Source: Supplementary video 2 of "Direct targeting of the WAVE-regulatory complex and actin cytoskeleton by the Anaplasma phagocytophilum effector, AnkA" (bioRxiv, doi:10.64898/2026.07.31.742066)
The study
The authors look for the host proteins that AnkA interacts with, and examine what AnkA does to the host actin cytoskeleton, using proteomics, biochemistry, crystallography and microscopy.

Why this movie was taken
Abi1 is a host adapter protein earlier reported to bind AnkA, and a component of the WAVE Regulatory Complex, which regulates branched actin. This movie films Abi1 for comparison with separate movies of AnkA-eGFP. B16F1 cells (mouse melanoma line, chosen because they transfect easily and form large lamellipodia) were transfected with Abi1-mCherry, plated on laminin-coated glass and left to adhere for about 5 h. There is no infection, and the caption mentions no AnkA. Single panel, live AiryScan confocal imaging at 37 °C; red is Abi1-mCherry, the only marker shown. One frame every 10 s, 30 frames; the printed clock (read as min:s) runs from 00:00 to 04:50. Scale bar 10 µm.

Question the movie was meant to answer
Where in the cell is Abi1-mCherry found, and does its distribution change over time as the cell changes shape or position?

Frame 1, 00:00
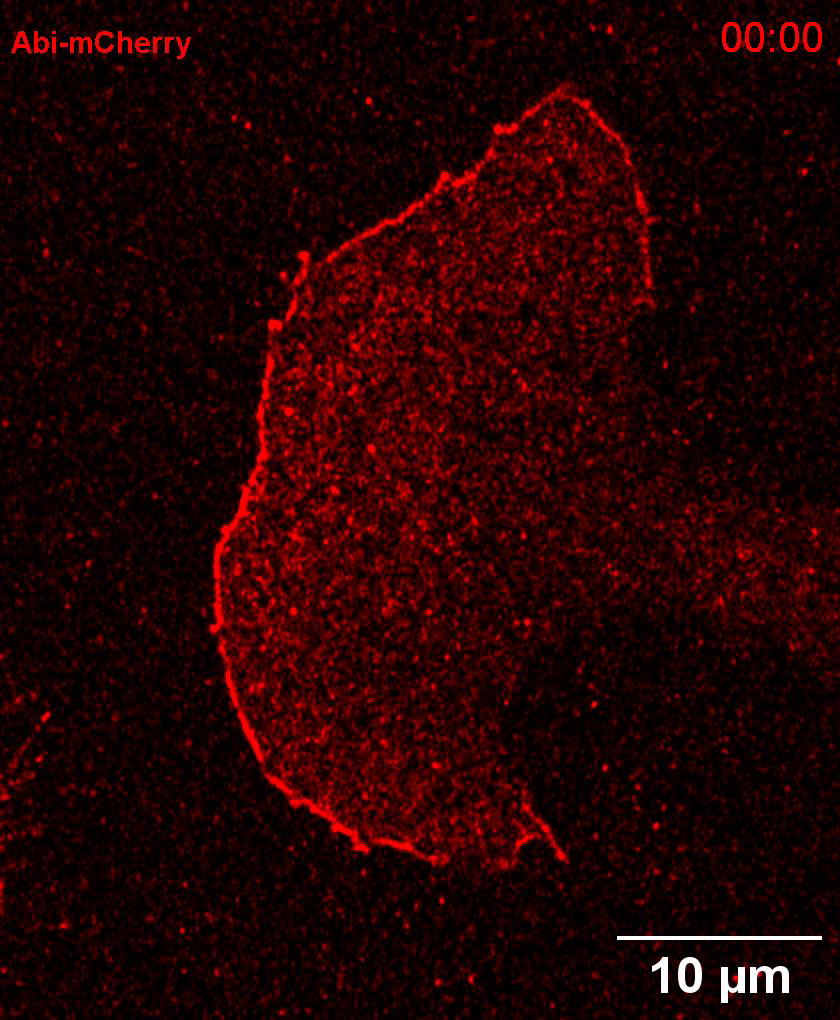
This melanoma cell has spread on laminin into a broad, crescent-shaped lamellipodium, with Abi1-mCherry concentrated in a thin line at its outermost rim. Abi1 is one of five subunits of the WAVE Regulatory Complex. From other work, Rac-GTP and acidic membrane lipids recruit and activate this complex at the plasma membrane, where WAVE switches on Arp2/3. New actin branches then grow against the membrane and push it outward, while the older network flows rearward and disassembles. Laminin-bound integrins probably help keep Rac active here.

The rim line follows nearly the whole convex front, roughly 40 µm from tip to tip, and wraps around both ends. It is absent from the concave side facing the dim haze that is probably the thicker cell body, so the cell is already polarized. A few gaps and bright knobs interrupt the line; the knobs may be tips of microspikes or small folds. Weaker, grainy signal behind the rim is probably a cytosolic pool that can exchange with it.

Abi1 marks where the complex sits, not whether it is active, and one frame cannot show whether this edge is advancing. The movie will test whether Abi1 stays with the edge as it moves.

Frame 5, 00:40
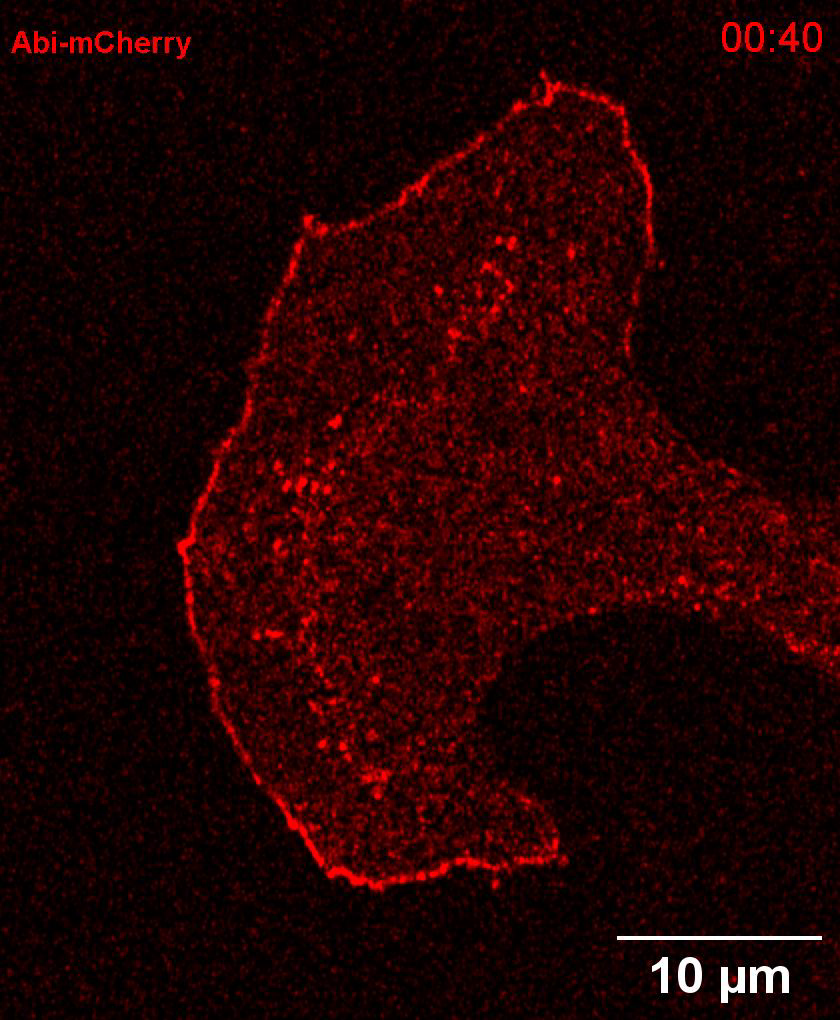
The cell is pushing its lamellipodium forward, and Abi1 stays at the moving rim. The middle of the convex front advances about 1.4–1.9 µm in 40 s (roughly 2–3 µm/min), while the lower flank, upper front and upper tip mostly gain only about 0.6–0.7 µm. Net advance means that branched actin growth against the membrane is outpacing rearward flow, most strongly at the middle. Abi1 probably keeps its place through ongoing recruitment and exchange at the membrane, since complexes anchored in the actin network would be left behind. At the lower end, the gap in the rim closes by 00:20, and a continuous Abi1 line then encloses a rounded lobe.

From 00:30, a band of Abi1 spots emerges about 4–6 µm behind the front and sharpens by 00:40. These could be complexes at young adhesions or on membrane vesicles, but a focus shift may also have revealed them, because the whole cell becomes crisper. The former haze now resolves as a neck, probably leading to the cell body, with no continuous Abi1 line along its concave margins.

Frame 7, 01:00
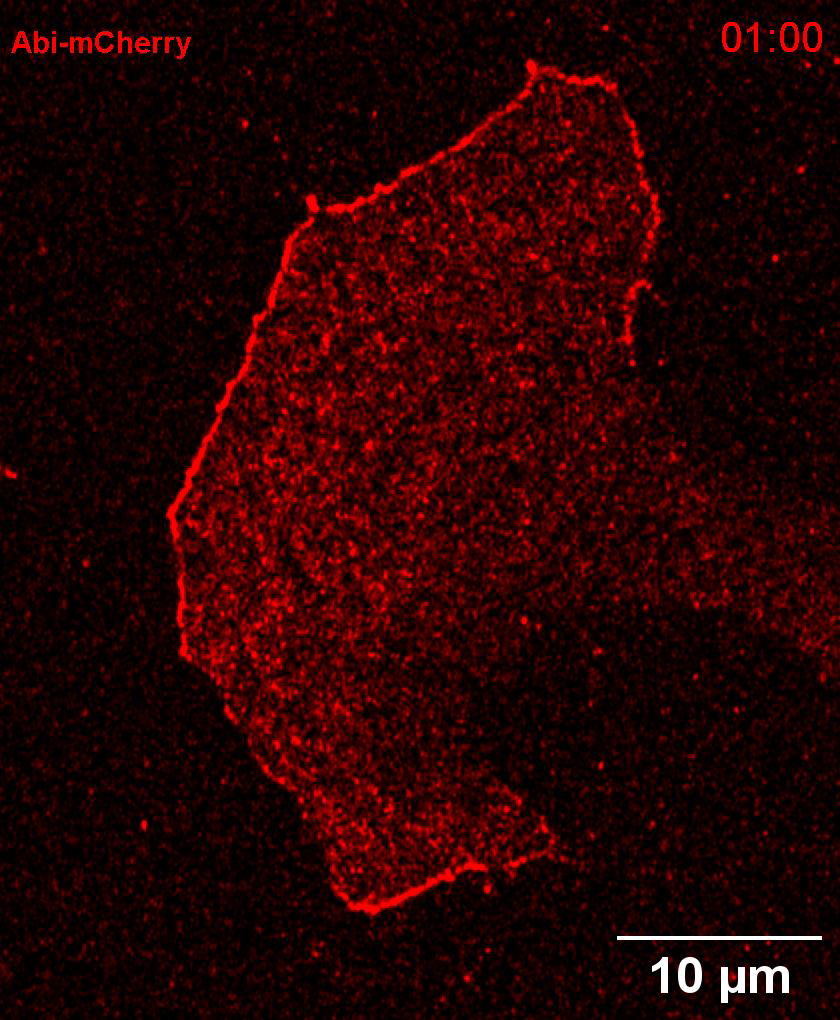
The lamellipodium is no longer advancing as one front: a stretch near the lower end collapses while its neighbours keep protruding. By 00:50 this edge has pulled back up to about 1.5 µm within 10 s. By 01:00 the retreat has spread both ways along the rim, about 2.5 µm toward the middle of the front and also down toward the lower lobe, where the edge draws in by about 1 µm. Retreat several times faster than the protrusion it replaces suggests a loss of adhesion or membrane support, with flow or contraction pulling the network in, rather than stalled growth alone.

Abi1 follows the difference. It is patchy but still present on the retracting edge at 00:50 and broken and faint by 01:00, including the stretch beside the lobe, while rims that gained about 0.5–1.2 µm keep a bright line. Retraction was therefore under way before Abi1 was fully lost, though 10 s sampling cannot establish cause.

The inner spots fade as the neck blurs and specks outside the cell appear, so focus probably moved toward the glass. That weakens the adhesion explanation and leaves vesicles or dorsal structures more plausible.

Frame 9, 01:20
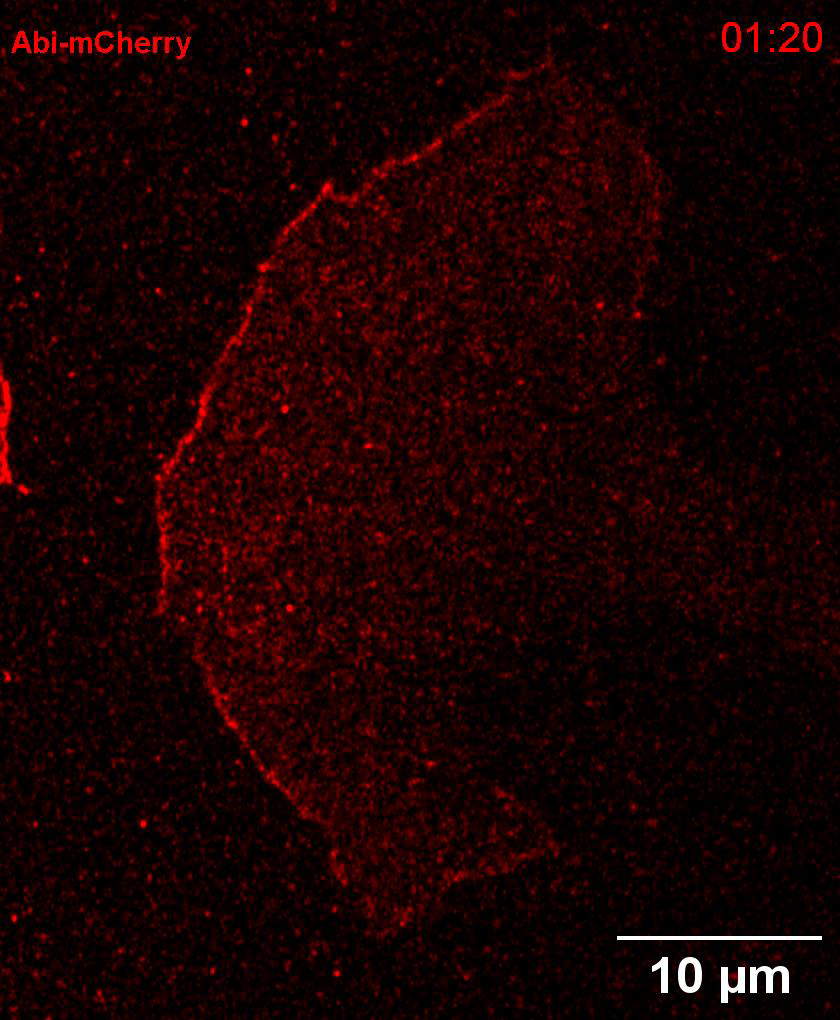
The stretch that had collapsed is switching back to an Abi1-lined edge, while the failure moves outward from it along the rim in both directions. By 01:10 the collapsed stretch's line is nearly continuous again, and retreat there has stopped or slightly reversed. Local Rac signaling has probably recovered enough to recruit the complex again, although renewed branching is inferred. At its upper border, the notch has shifted about 2 µm toward the middle of the front by 01:20, with little Abi1 across the step. On the other side, the lobe's outer flank has lost most of its Abi1 line and narrows by up to about 1 µm, although the lobe's far margin stays lined. A disturbance leaving one site both ways could be a spreading wave of signaling or mechanical failure.

Most of the front above the notch still gains roughly 0.5–1 µm with Abi1 at its rim. A knob and its kink slide along the advancing edge, so they are not fixed to the laminin.

A neighboring cell's bright Abi1 rim enters the field as this cell dims throughout. The neck has faded while specks on the glass show, so focus low in the cell probably explains the general dimming; it is not evidence of Abi1 loss.

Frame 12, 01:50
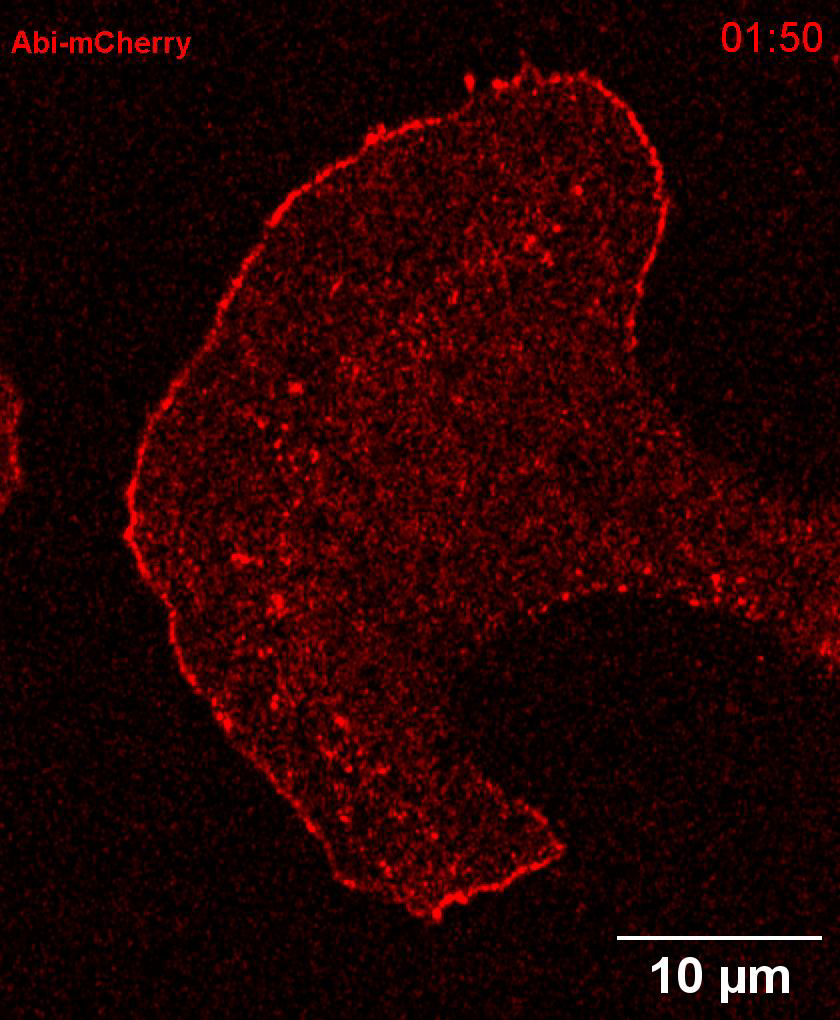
The cell is repairing its broken front: the collapsed stretch protrudes again while the defect moves along the rim toward the middle. By 01:40 the Abi1 gap lies about 3–4 µm farther along than at 01:20, and by 01:50 Abi1 forms a nearly continuous line across it. Just behind the defect, the former notch fills by roughly 1 µm, leaving a shallow bend. Abi1 loss and recovery moving in sequence favor a traveling disturbance in Rac signaling or membrane support over a fixed bad patch of laminin, though mechanical spread remains possible.

The upper front gains about 1–1.5 µm and largely smooths its kink, so steady protrusion continues there at 2–3 µm/min. The lower flank barely advances.

At 01:50 the neck and inner spots return together and specks on the glass fade, so focus has probably moved up into the cell. The brighter rim therefore does not show new recruitment, and the spots again look like vesicles or dorsal structures. The neck's concave margin carries only scattered Abi1 puncta.

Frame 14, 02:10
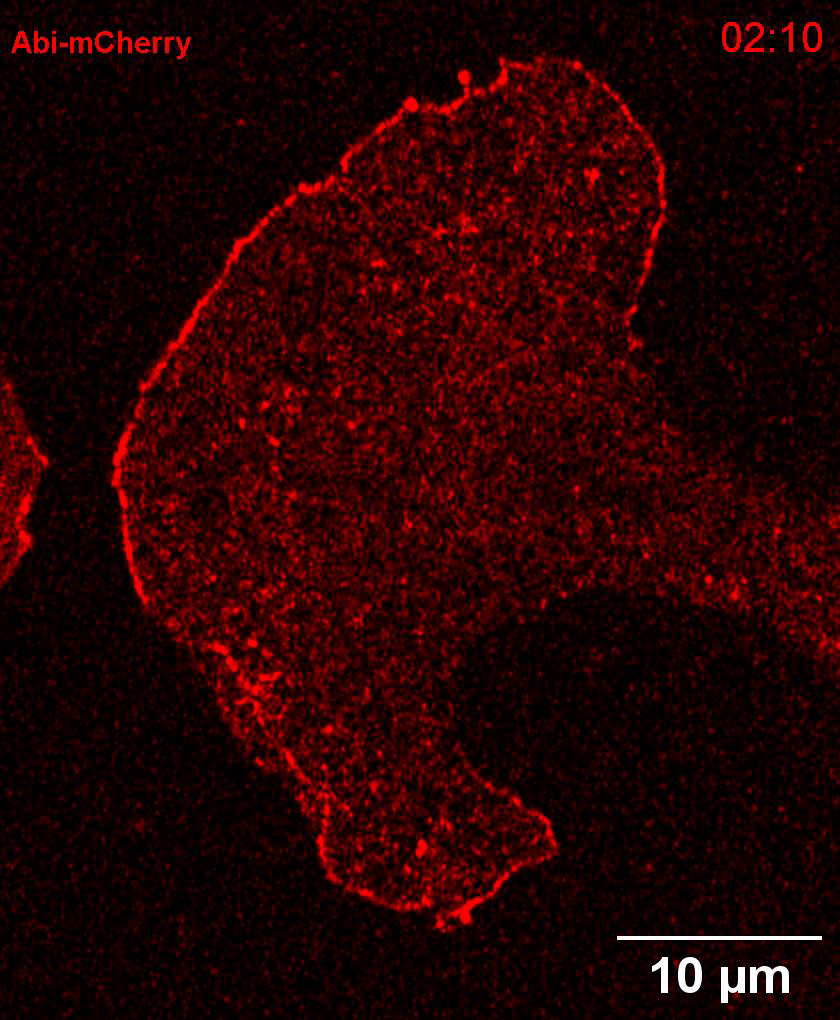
The lower flank, which had recovered, fails again, and this time its leading edge probably peels up and folds back as a ruffle. At 02:00 Abi1 forms a smooth, nearly continuous line there. Ten seconds later the cell's outline there has drawn in by roughly 0.7–1.2 µm, and a jagged Abi1 line lies a further 1–2 µm inside it, with grainy cytoplasmic signal still outside that line and only a weak outer rim. Simple retraction would keep Abi1 on the new boundary, so the sheet probably pulls back partly while its lifted membrane tip carries Abi1 farther rearward. One optical plane cannot prove this. From other work, poorly anchored lamellipodia lift and ruffle rearward as actin keeps growing, but networks of long, sparsely branched filaments are also prone to lifting (PMC7239657).

The earlier collapse may also have included some folding, and failure returning to this flank suggests repeated weak adhesion rather than only a single traveling disturbance.

Just above the fold, Abi1 thins across a break of several micrometers. Beyond it, the former bend has filled by about 1.3 µm behind a sharp Abi1 line, so protrusion persists. The uppermost front also advances, but more unevenly, with new kinks between its knobs.

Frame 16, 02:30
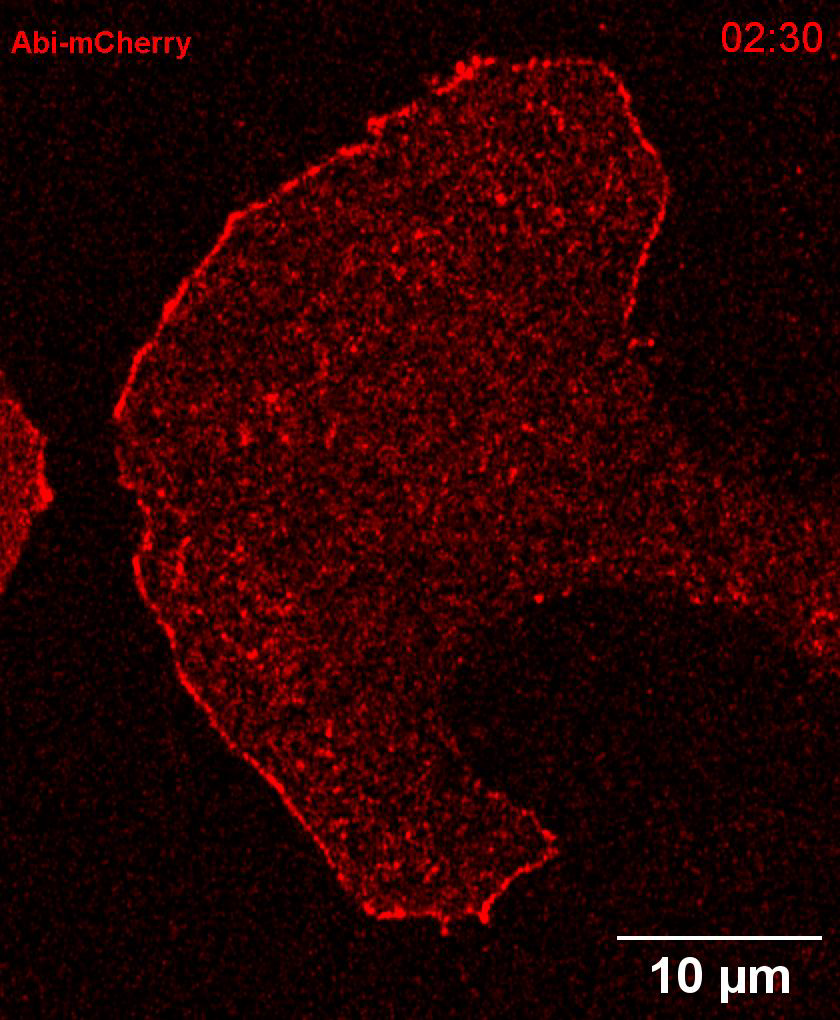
The lamellipodium repairs its lower flank while the failure travels along the rim into the middle of the front, as the first one did. By 02:20 Abi1 lines the flank's outer edge again, and the inner line there has broken up; by 02:30 the rim lies roughly 0.5–1 µm beyond its weak outline at 02:10, recovering most of what it had lost. The line returns at the outer edge rather than by the inner line moving outward, which fits a collapsing ruffle above a sheet that had pulled back only partly.

The upper border of the Abi1 break shifts about 7–8 µm along the rim in the first 10 s, then under 2 µm. The newly affected edge retreats by up to about 1 µm, and a short Abi1 line about 2 µm inside it is probably another fold. A weakly held flank repeatedly launching a peeling wave would fit both episodes, although a signaling wave is not excluded.

Beyond the break, the Abi1-rich front still gains about 1 µm. Nearer the upper tip, separate knobs converge into a cluster as the rim fills between them, consistent with microspike tips drifting sideways and merging.

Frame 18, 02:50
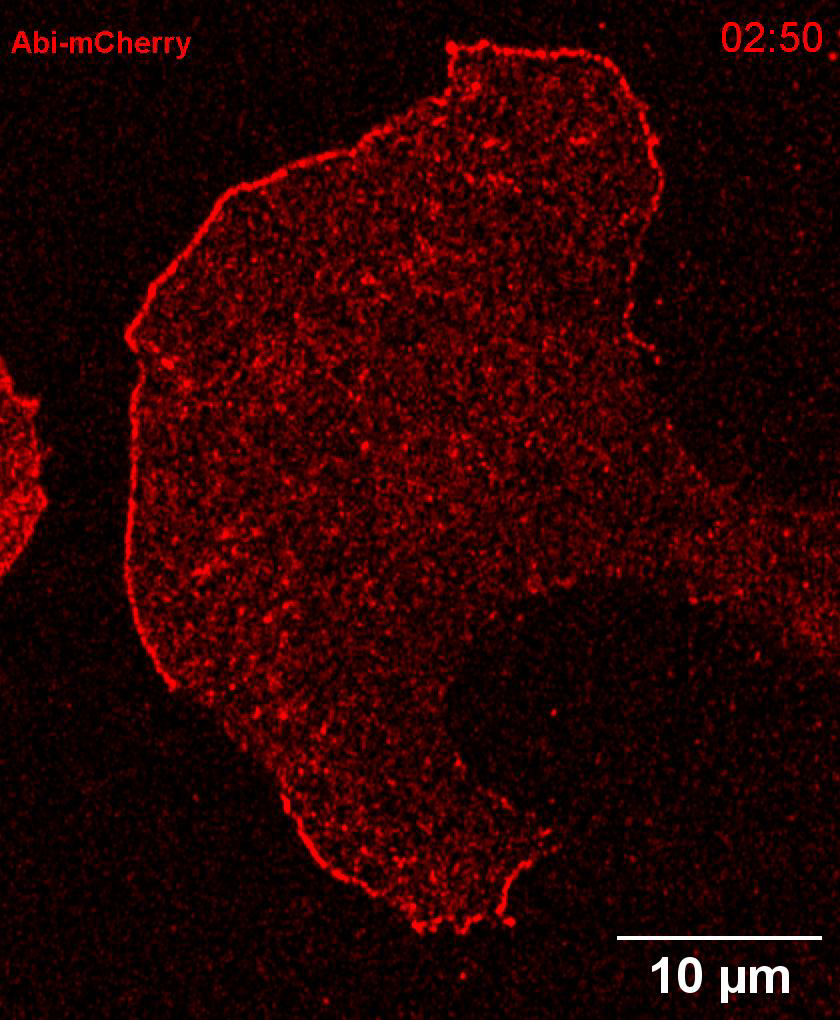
The cell heals the front behind its second traveling failure while the same flank starts a third. By 02:40 Abi1 is patchy across the old break; by 02:50 a continuous line runs along it, leaving a gap under 1 µm at a sharp step. The step moves about 2 µm along the rim every 10 s, and the edge it passes sits about 1 µm farther back yet carries Abi1. The complex therefore returns within 10–20 s, probably restarting branching from the retracted position.

The lower flank keeps its Abi1 line at 02:40, but loses it over about 7 µm by 02:50, where the edge pulls in slightly. Lined rim on both sides argues against a focus effect. Intervals of roughly 80 and 40 s suggest a recurrently unstable flank, not a regular clock.

Near the upper tip, rim beside the knob cluster retreats up to 1 µm as the tip advances, forming a corner. The cluster may therefore have been crumpling membrane rather than merging microspikes.

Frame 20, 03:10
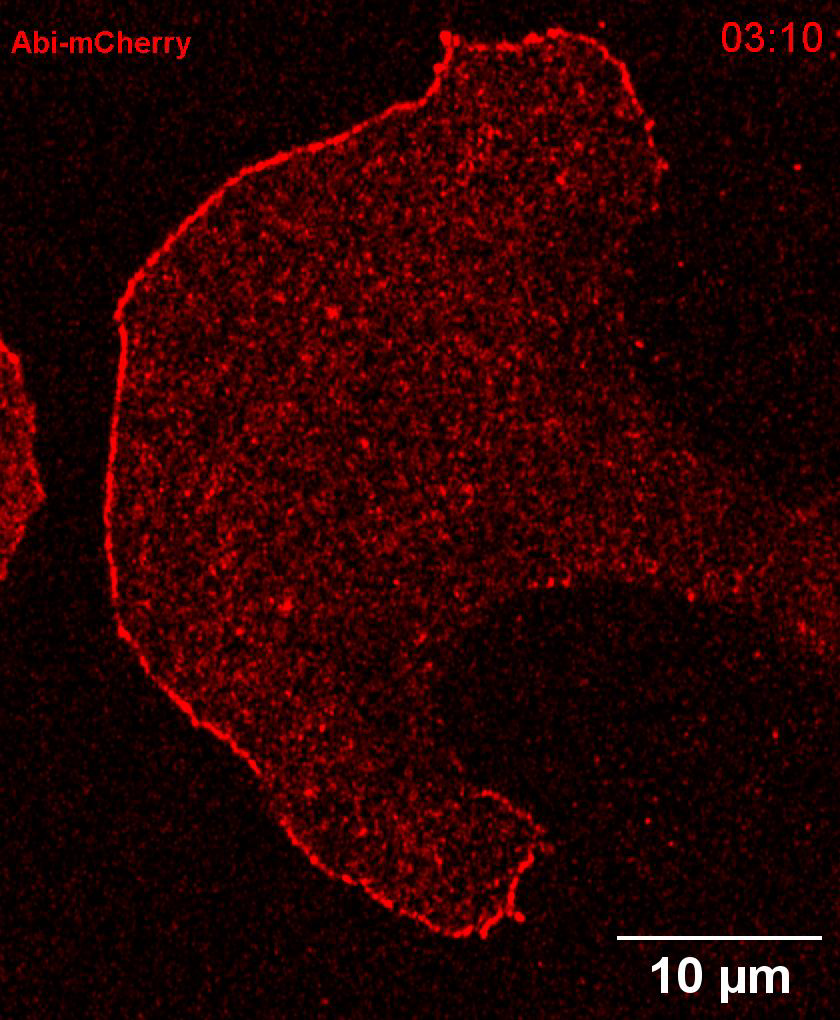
The cell stops both failures and restores Abi1 along nearly its whole front. The second traveling step almost stalls, shifting roughly 1 µm in 20 s rather than about 2 µm every 10 s, and shrinks to a slight kink as the stretch behind it gains about 1 µm beneath an Abi1 line. Renewed branched actin growth has probably caught up with the leading side.

The third flank failure does not spread. Abi1 is mostly back by 03:00, and the edge then sits about 0.5–1 µm farther out, with a short break near its lower end. Local loss of Abi1 therefore need not launch a wave, which qualifies the earlier idea.

The two ends change in opposite ways. Beside the upper tip, Abi1 disappears from several micrometers of the inward-facing margin; at the lower tip, it lines part of the concave side as that edge bulges out. Local reassignment of Rac activity may explain this better than a uniform focus change.

